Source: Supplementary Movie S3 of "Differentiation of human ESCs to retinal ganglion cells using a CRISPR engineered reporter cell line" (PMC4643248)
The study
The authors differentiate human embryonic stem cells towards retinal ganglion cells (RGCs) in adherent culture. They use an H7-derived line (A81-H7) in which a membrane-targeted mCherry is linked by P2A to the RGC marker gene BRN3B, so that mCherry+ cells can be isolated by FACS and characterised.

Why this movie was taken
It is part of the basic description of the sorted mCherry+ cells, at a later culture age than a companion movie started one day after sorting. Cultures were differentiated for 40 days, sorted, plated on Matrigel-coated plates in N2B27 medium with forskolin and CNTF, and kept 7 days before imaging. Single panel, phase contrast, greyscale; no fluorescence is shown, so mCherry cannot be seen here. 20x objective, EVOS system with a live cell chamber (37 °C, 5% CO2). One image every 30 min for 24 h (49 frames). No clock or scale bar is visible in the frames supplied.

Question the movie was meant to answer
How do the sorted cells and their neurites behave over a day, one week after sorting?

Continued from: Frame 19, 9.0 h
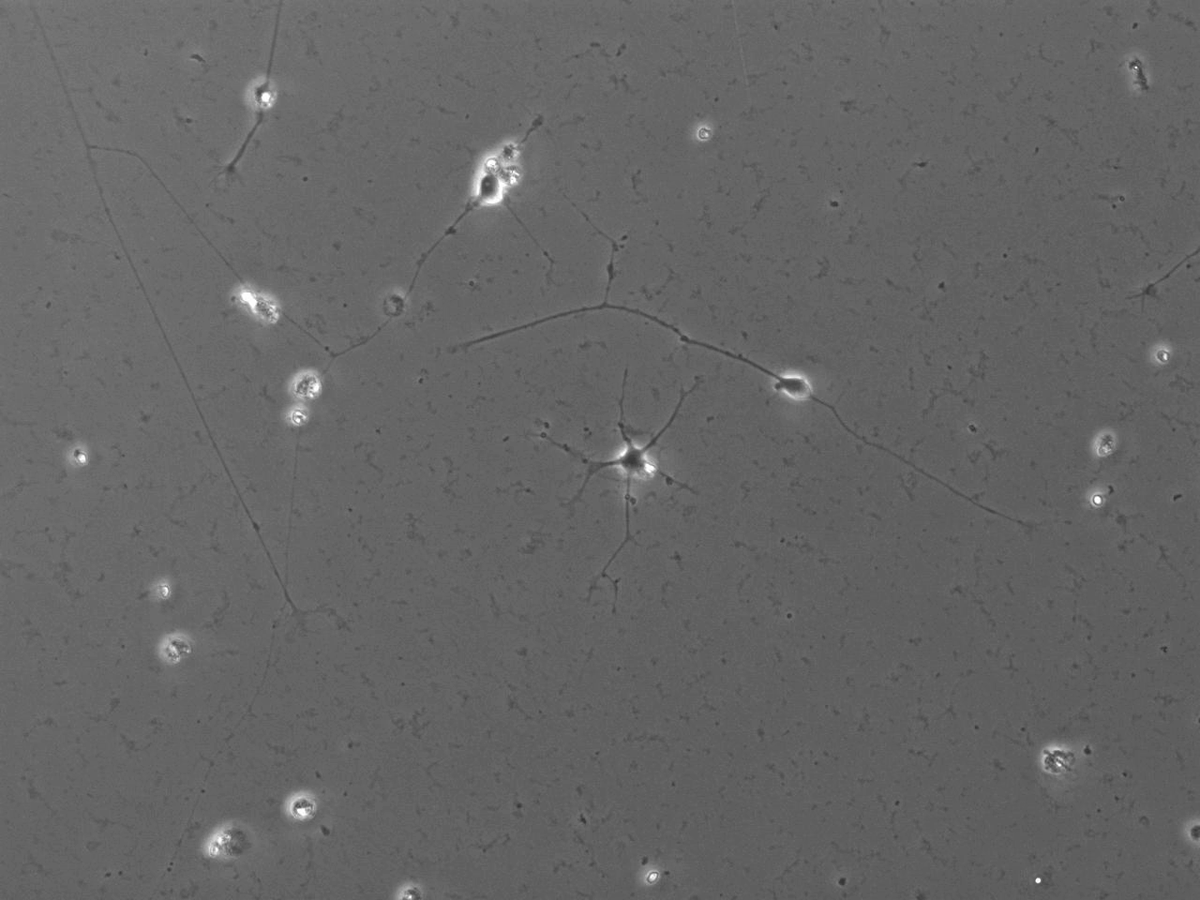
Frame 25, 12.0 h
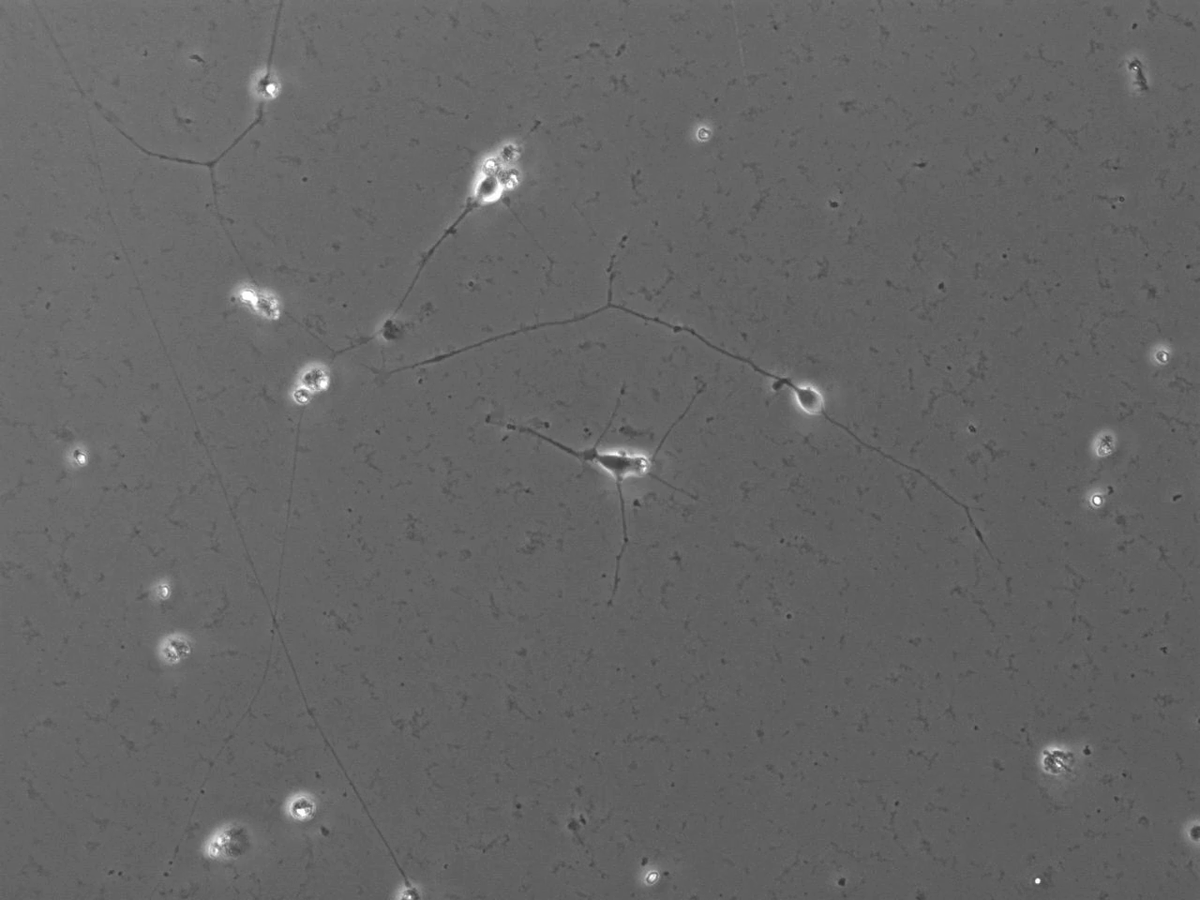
The neurons now meet other fibres often, and contact has varied effects. The upper-left growth cone crossed the thin fibre it had reached, so that contact was no lasting stop signal. It advanced fast until 10.5 h, then its shaft held at a rounded body, where adhesion or a stall are both possible.

The upper-edge cell put a process onto the thin fibre linked to the upper neuron by 9.5 h. The fibre was then drawn into a Y-shaped junction, suggesting adhesion under tension, not necessarily a synapse. Its soma hardly moved, so migration has paused.

The right-hand neuron's rerouted process advanced in bursts rather than steadily. Its tip held until 9.5 h, leapt forward by 10.0 h, drew back, then crept ahead again to end in a splayed growth cone close to the upper neuron's neurite, with no contact clearly made. The shaft straightened while the old twig shrank, supporting reallocation. Its opposite process lengthened until about 10 h, then redirected its end downward. The soma edged that way, off its knobbed base.

The central neuron's soma drifted away from its leftward process, then, after that process thickened around 11.5 h, stretched back into it. The growth cone from the right withdrew by 11 h.

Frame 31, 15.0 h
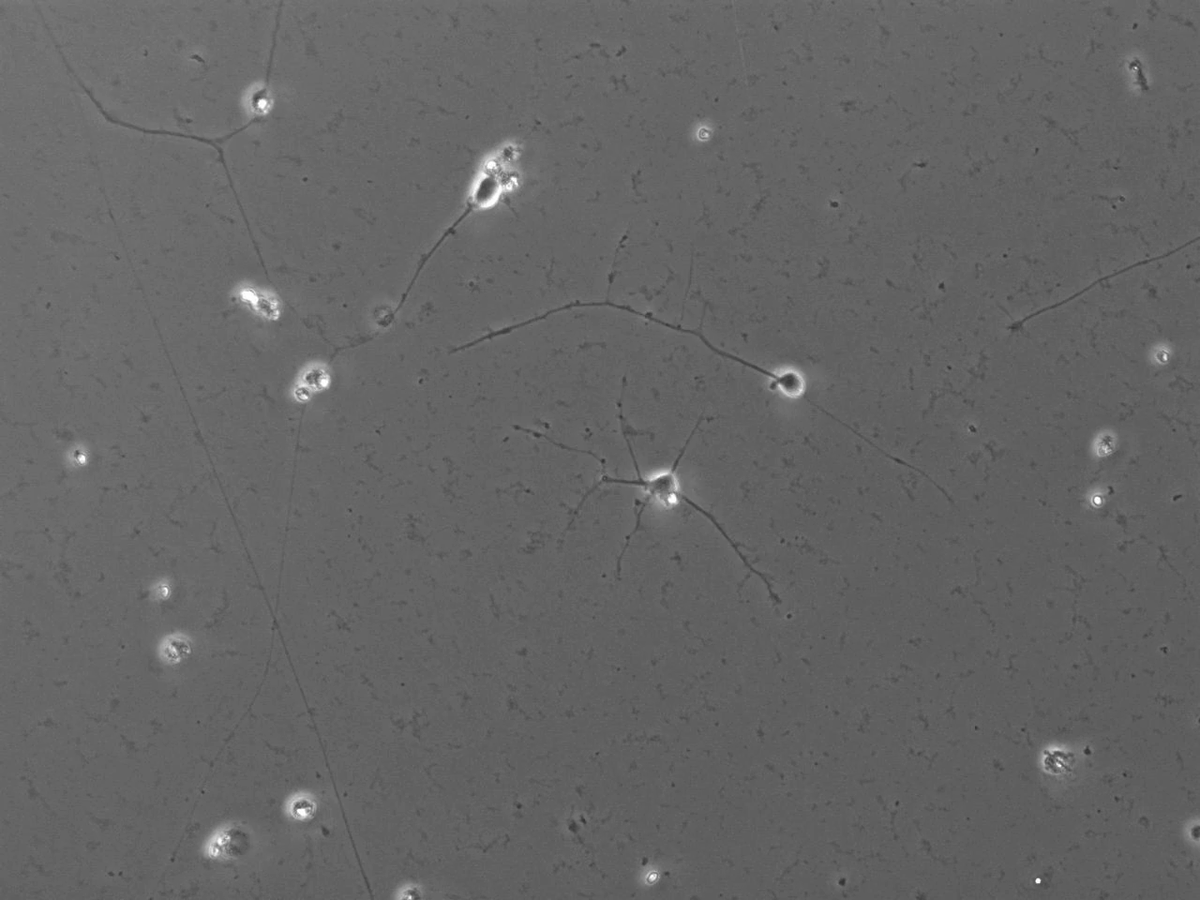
The central neuron has changed its leading process again. Its thick leftward process held until 12.5 h, thinned by 13.0 h as the cell sprouted in several directions, thickened once more at about 14.0 h, then thinned again. A lower-left branch grew and faded, while a thin process on the opposite side became distinct around 14.0 h and lengthened quickly. It is now the longest, and the soma has moved toward it and rounded up. The soma first shifted in the same half hour that this process emerged, so half-hour sampling cannot say here which came first.

The right-hand neuron's rerouted process shortened mainly in the first hour, buckling sharply before straightening; its tip regained some ground after 14.0 h. The soma returned to its knobbed base as the opposite process thinned and pulled back, so tension probably shifted between the two.

The upper-edge cell's Y-junction slid toward its soma and back as the downward arm thickened, supporting a mobile mechanical attachment. The long left fibre kinked and thickened at 12.5 h. A swelling with fine side protrusions then stood partway along it by 13.0-13.5 h and faded by 14.5 h, perhaps an actin-wave-like swelling or another neurite following it. By 14.0 h its lower end had come off the rounded body and swept sideways, as if that anchor had failed under tension. A growth cone entered from the right by 13.0 h, advanced, then slowed after 14.5 h.

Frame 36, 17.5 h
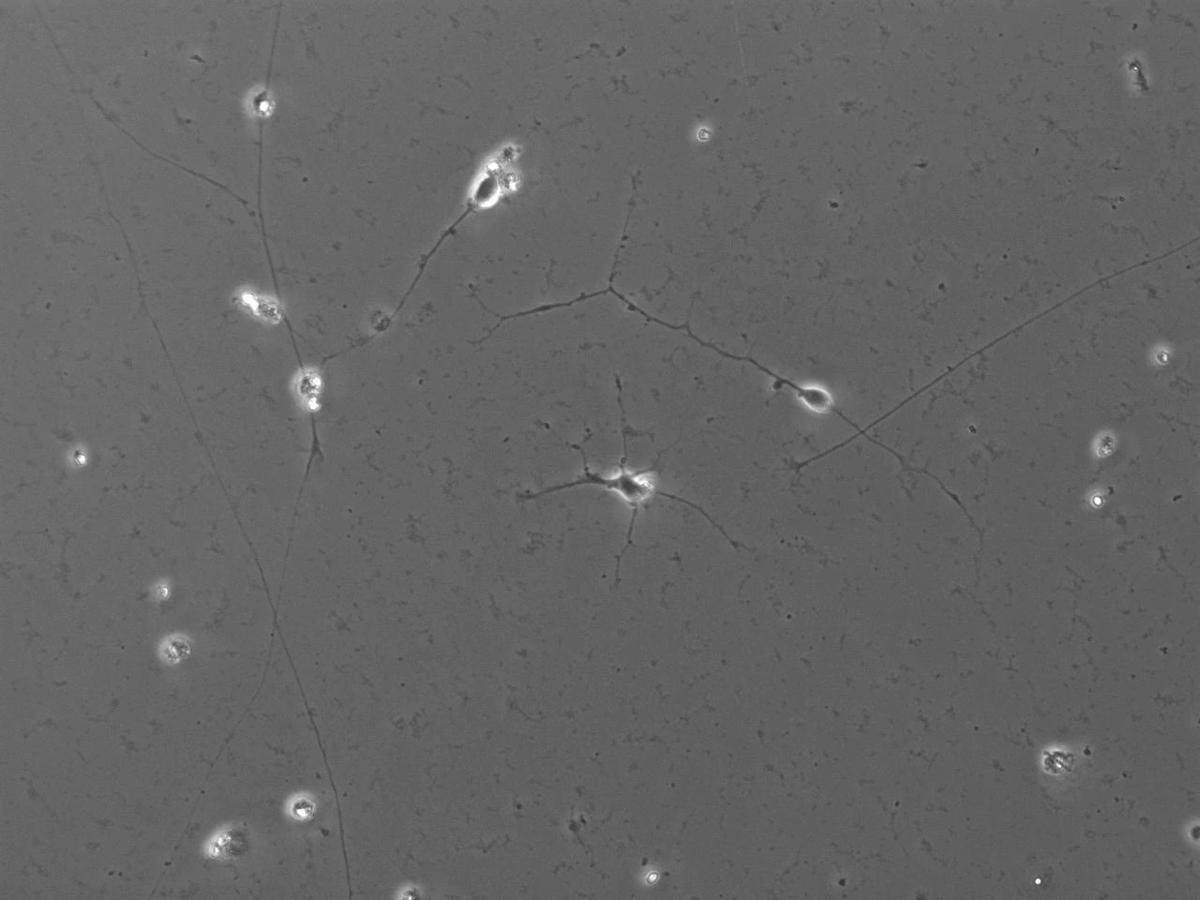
The upper-edge cell's downward process has become its leading growth cone. It reached the upper neuron's thin fibre near the kink by about 16.0-16.5 h, then passed the granular bodies and now ends in a splayed tip further down that fibre. Following a fibre after contact suggests adhesive guidance, in contrast with the earlier crossing. As it advanced, its shaft straightened, and the side arm thinned and its junction slid downward, as a pulling tip would cause; the soma stayed put.

The central neuron's leading process lost its dominance by 16.0 h: it thinned, drew back and forked, but persists as a slender process. An upward process thickened, then shrank after 16.5 h, and a leftward one thickened with the soma drawn toward it, so dominance still switches within about an hour.

The right-hand neuron's soma moved steadily off its knob toward the opposite process, which thickened mainly after 17.0 h. Its rerouted process shortened and forked finely, while the lengthened old twig bent it sharply, probably under tension. The growth cone from the right advanced fast, crossed the opposite process by 17.0 h, then slowed; whether contact influenced either is unclear.

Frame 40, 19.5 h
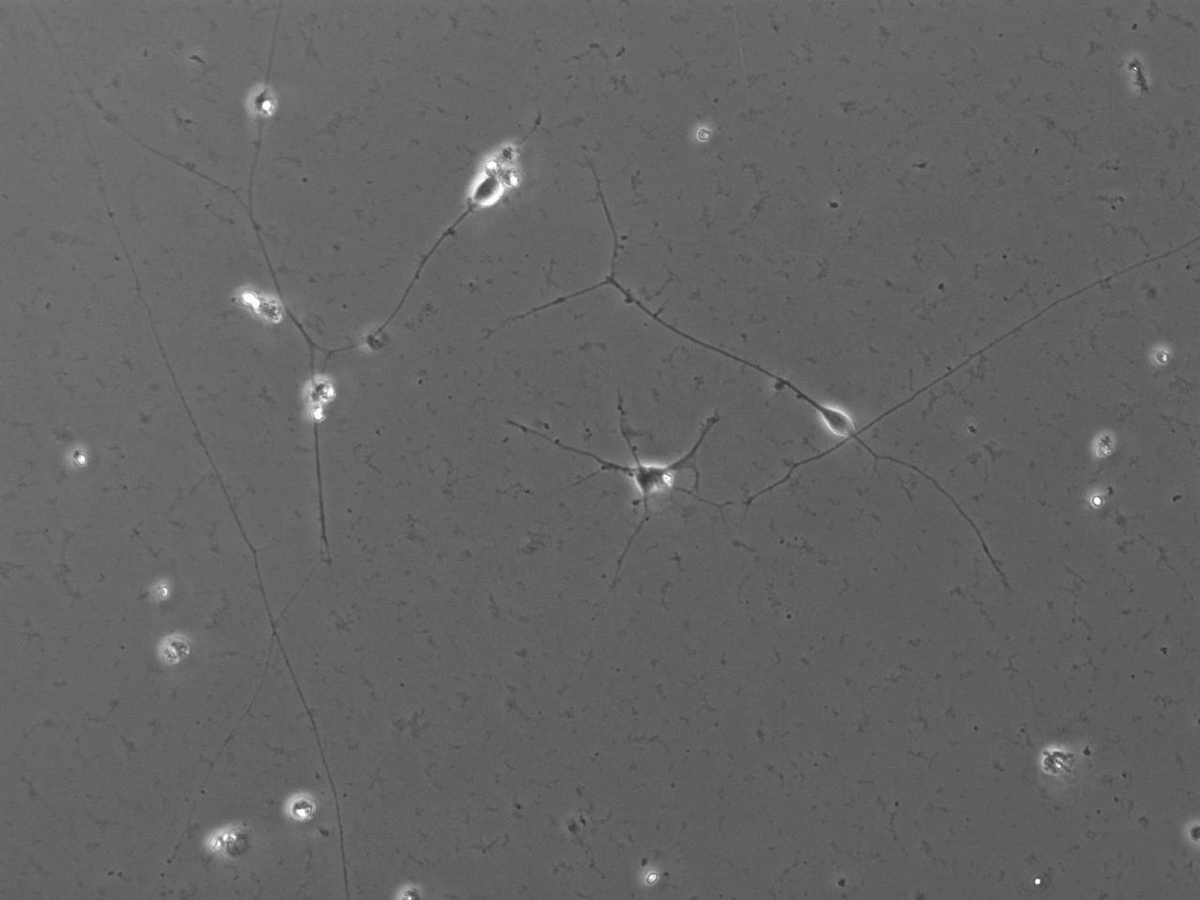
Mechanical coupling between neurites is now obvious. The upper-edge cell's growth cone followed the thin fibre until about 18.0 h, then veered off it, advanced down until 19.0 h and recoiled somewhat. As it left, it bowed the fibre sideways, so guidance along it was only temporary. By 19.5 h the upper neuron's neurite was drawn into a sharp Y, carrying its attached round body along, so adhesion under tension is likely. That neuron's soma did not move with the pull; the short process at its opposite pole, present since the start, only lengthened slightly.

The right-hand neuron's soma moved further off its knob, fastest in the last half hour, as the opposite process thickened and lengthened. Its long process straightened under that pull. The rerouted branch thinned while the old twig lengthened, so reallocation is reversible.

The growth cone from the right met or nearly met the central neuron's rightward process from 18.0 h, then stalled and pulled back by 19.5 h, its shaft kinking; contact-induced withdrawal is only a guess. The central neuron meanwhile thickened an upward-right process and a leftward sister branch.

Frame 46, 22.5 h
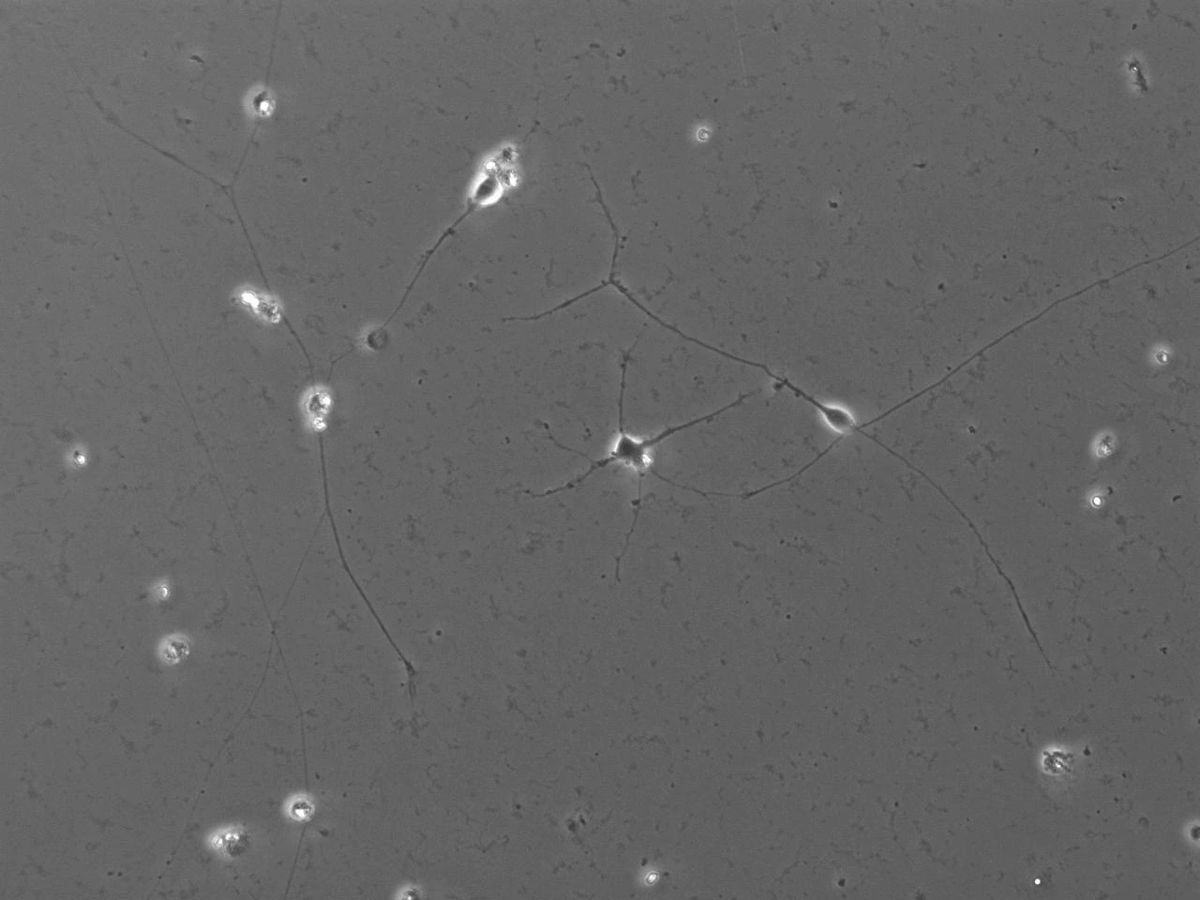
The neurons are holding some contacts under tension while others slip or break and re-form. The upper-edge cell's growth cone advanced beyond the upper neuron's fibre until 21.5 h, recoiled by 22.0 h, then partly recovered. The fibre stayed joined to its shaft but its link thinned as the junction slid, so this looks like sliding adhesion rather than a fixed synapse. In olfactory axons, shaft junctions slide in this way when adhesion and axon tension compete (PMC5478281).

The growth cone from the right and the central neuron's rightward process separated by a clear gap at 20.0 h, then met again by 20.5 h. Their sharp angle pulled out into a smooth line after 21.0 h, so a lasting repulsion is unlikely even if the first contact ended in withdrawal.

The central neuron thickened its leftward process and stretched into it at 20.5 h, then lost that lead by 21.0 h. In the last half hour its upper-right process shot toward the right-hand neuron's knobbed base, as the soma moved upward.

The right-hand neuron's opposite process lengthened until about 21.5 h, yet its soma returned after a brief shift. Its leftward branch thickened while the upward one shrank, then this reversed, probably through shared cytoskeletal supply or tension.

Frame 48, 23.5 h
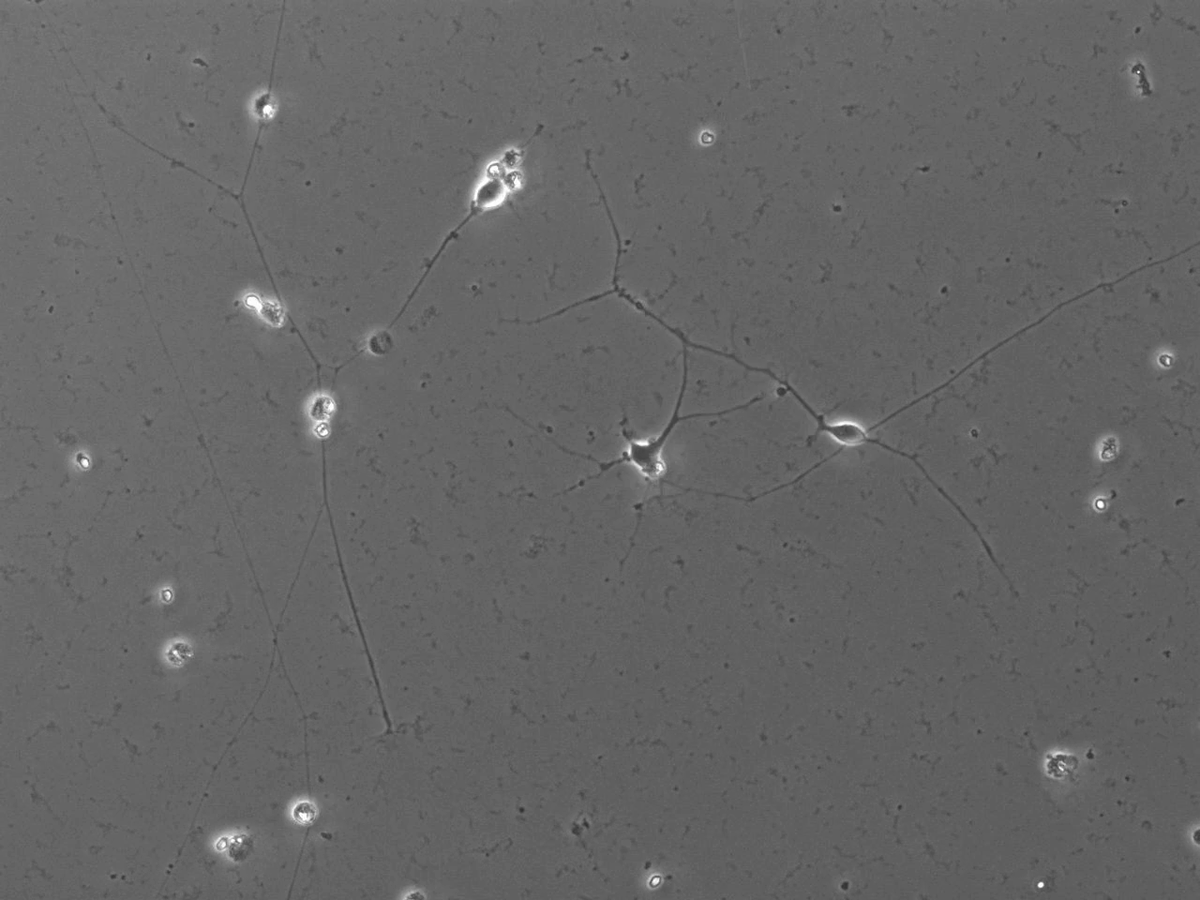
The central neuron has turned exploration into a mechanical link with the right-hand neuron. Its upper-right process reached, or nearly reached, the knob by 23.0 h and put out a short side branch from its thickening shaft. That branch then extended onto the right-hand neuron's long process, while the original tip thinned and drew back slightly. The long process now bends toward the central neuron at the contact, as an adhesive, pulling branch would cause; no synapse can be inferred. The old upward process shrank to a stub and the leftward ones thinned, consistent with a limited cytoskeletal supply. The soma moved toward the upper-right process mostly in the first half hour, as its tip arrived at the knob. So the branch's later contact did not start the move, but traction from the process that had already grown may have.

The right-hand neuron's opposite process kinked and shortened, yet its soma shifted away from the knob, so length alone does not predict soma pull.

The upper-edge cell's growth cone advanced mainly before 23.0 h, then swung sideways as its shaft straightened. The growth cone from the right keeps its contact with the central neuron.

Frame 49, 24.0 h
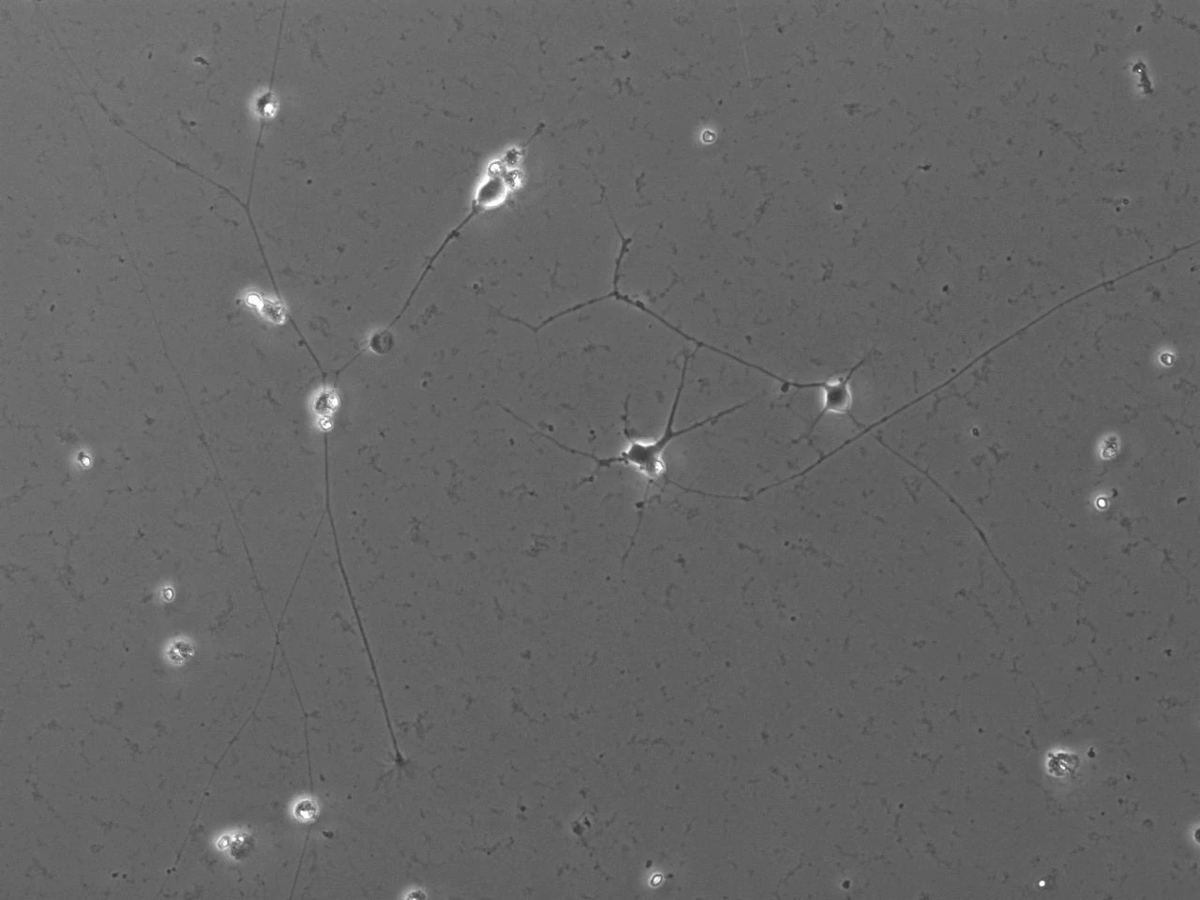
The right-hand neuron ends the day by changing polarity. Its spindle-shaped soma rounds into a compact, multipolar body, shifts off the line of its two main processes and moves nearer its knob, while extending a new process up and away from the central neuron. The opposite process thins near the soma although its tip reaches slightly farther, so its proximal pull or adhesion probably weakened. The soma also clears the fibre from the right that lay against it; that fibre keeps its contact with the central neuron.

The long process straightens at the central neuron's contact, where the branch now ends in a small fork. The link persists or stays close, but its pull has eased or been outweighed. Farther out, the upward branch collapses to a thin distal strand while its sister kinks.

The upper-edge cell's growth cone advances again, splaying at its tip. The upper neuron's soma holds position, so these neurons still differ in activity after a day of repeated remodelling.

